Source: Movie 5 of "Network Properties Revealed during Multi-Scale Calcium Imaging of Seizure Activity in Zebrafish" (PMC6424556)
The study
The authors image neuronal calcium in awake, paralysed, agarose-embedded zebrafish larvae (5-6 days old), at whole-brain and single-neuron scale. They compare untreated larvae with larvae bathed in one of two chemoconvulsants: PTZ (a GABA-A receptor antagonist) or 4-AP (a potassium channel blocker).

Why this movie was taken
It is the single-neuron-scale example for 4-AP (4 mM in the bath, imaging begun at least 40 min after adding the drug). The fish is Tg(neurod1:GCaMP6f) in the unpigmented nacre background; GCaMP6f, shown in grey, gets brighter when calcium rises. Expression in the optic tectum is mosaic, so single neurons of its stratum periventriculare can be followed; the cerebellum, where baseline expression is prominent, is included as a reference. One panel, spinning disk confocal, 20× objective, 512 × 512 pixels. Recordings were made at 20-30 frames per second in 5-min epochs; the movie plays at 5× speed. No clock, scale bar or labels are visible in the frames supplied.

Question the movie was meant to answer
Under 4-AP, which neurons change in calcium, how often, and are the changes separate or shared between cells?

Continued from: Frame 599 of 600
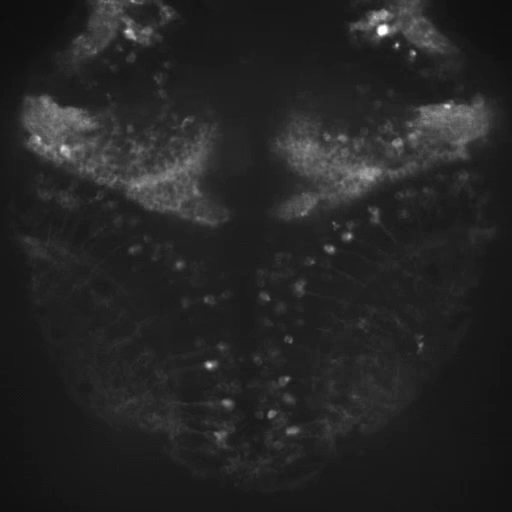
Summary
4-AP blocks some potassium channels, prolonging spikes and increasing transmitter release without directly blocking GABA-A inhibition. Under this drive two kinds of activity coexist: small, changing sets of neurons fire in turn, and the cerebellum repeatedly shows brief events shared by both wings. The network never discharges as a whole. Times are given in frames because the clip's real duration is uncertain: five minutes would mean 0.5 s per frame, 30-per-second playback at 5× only about 0.17 s.

Early on, cerebellar somata and one tectal neuron with its arbor fire (frames 1-93), the latter in two bursts. Somata in one cerebellar wing then switch on in turn (94-111). At 113-117 the lateral neuropil of both wings rises together by about 20 to 25%, with single cells in cerebellum and tectum joining. Similar events follow, mostly smaller, at about 153, 184, 250, 495, 510, 544, 578 and 589. One tectal lobe has its own neuropil event (150-165) and begins another at 594. Most labelled tectal somata look alike at the start and end.

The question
Cells that change include lateral cerebellar neuropil, many cerebellar somata, especially at the tectal margin, a minority of periventricular tectal neurons, rostral midline somata and isolated neuropil strips. Changes are both separate and shared. Frames 330-345 and 427-473 show staggered events with quiet neighbours. But the lateral neuropil of the two wings follows nearly one time course (correlation 0.96), and away from it 26 of 43 detected events in one wing have a partner in the other within two frames, against about 15 expected by chance. Two marginal somata across the midline fire together twice (249-250 and 487-491).

About half of roughly 120 active sites fire at least twice, and typical transients last some 14 to 24 frames at half height. True rates in seconds need the original frame timing.

In the companion untreated recording the wings also share activity, less tightly (frame-to-frame correlation 0.61 against 0.86), and almost no tectal somata change. In the PTZ recording nearly the whole labelled tissue rises at once; here at most about 14% of the labelled area is raised by a fifth. One fish per condition, with different labelling and focal planes, cannot show how much 4-AP changed.

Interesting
The bilateral cerebellar events have no visible source. Common mossy-fibre input to lateral granule cells is likely, since they are too fast and restricted for a focus shift. In other work lateral granule cells send axons to Purkinje cells and on to hindbrain crest cells (PMC13249537), so such events could reach both. Confidence in the events is high, in their cause low. Imaging pontine and other precerebellar neurons together with granule cells, with fictive-swim recording, would help.

One tectal arbor lights strongly with its soma early (22-75) and again at 424-450 with only a small somatic rise. Dendritic input or a few spikes may admit calcium mainly there. Another strip brightens three times (52, 96, 291), before or without the nearest soma, so 4-AP may excite axons or an out-of-plane cell. Confidence is moderate for the arbor, low for the strip. Sparse labelling, volumetric imaging and tetrodotoxin would test this.

A periventricular tectal soma rises at 110-115 and stays raised for about 250 frames, far longer than other cells. Continuous firing or impaired calcium clearance could do this. Confidence in the duration is high, in its cause low; cell-attached recording during imaging would separate them.

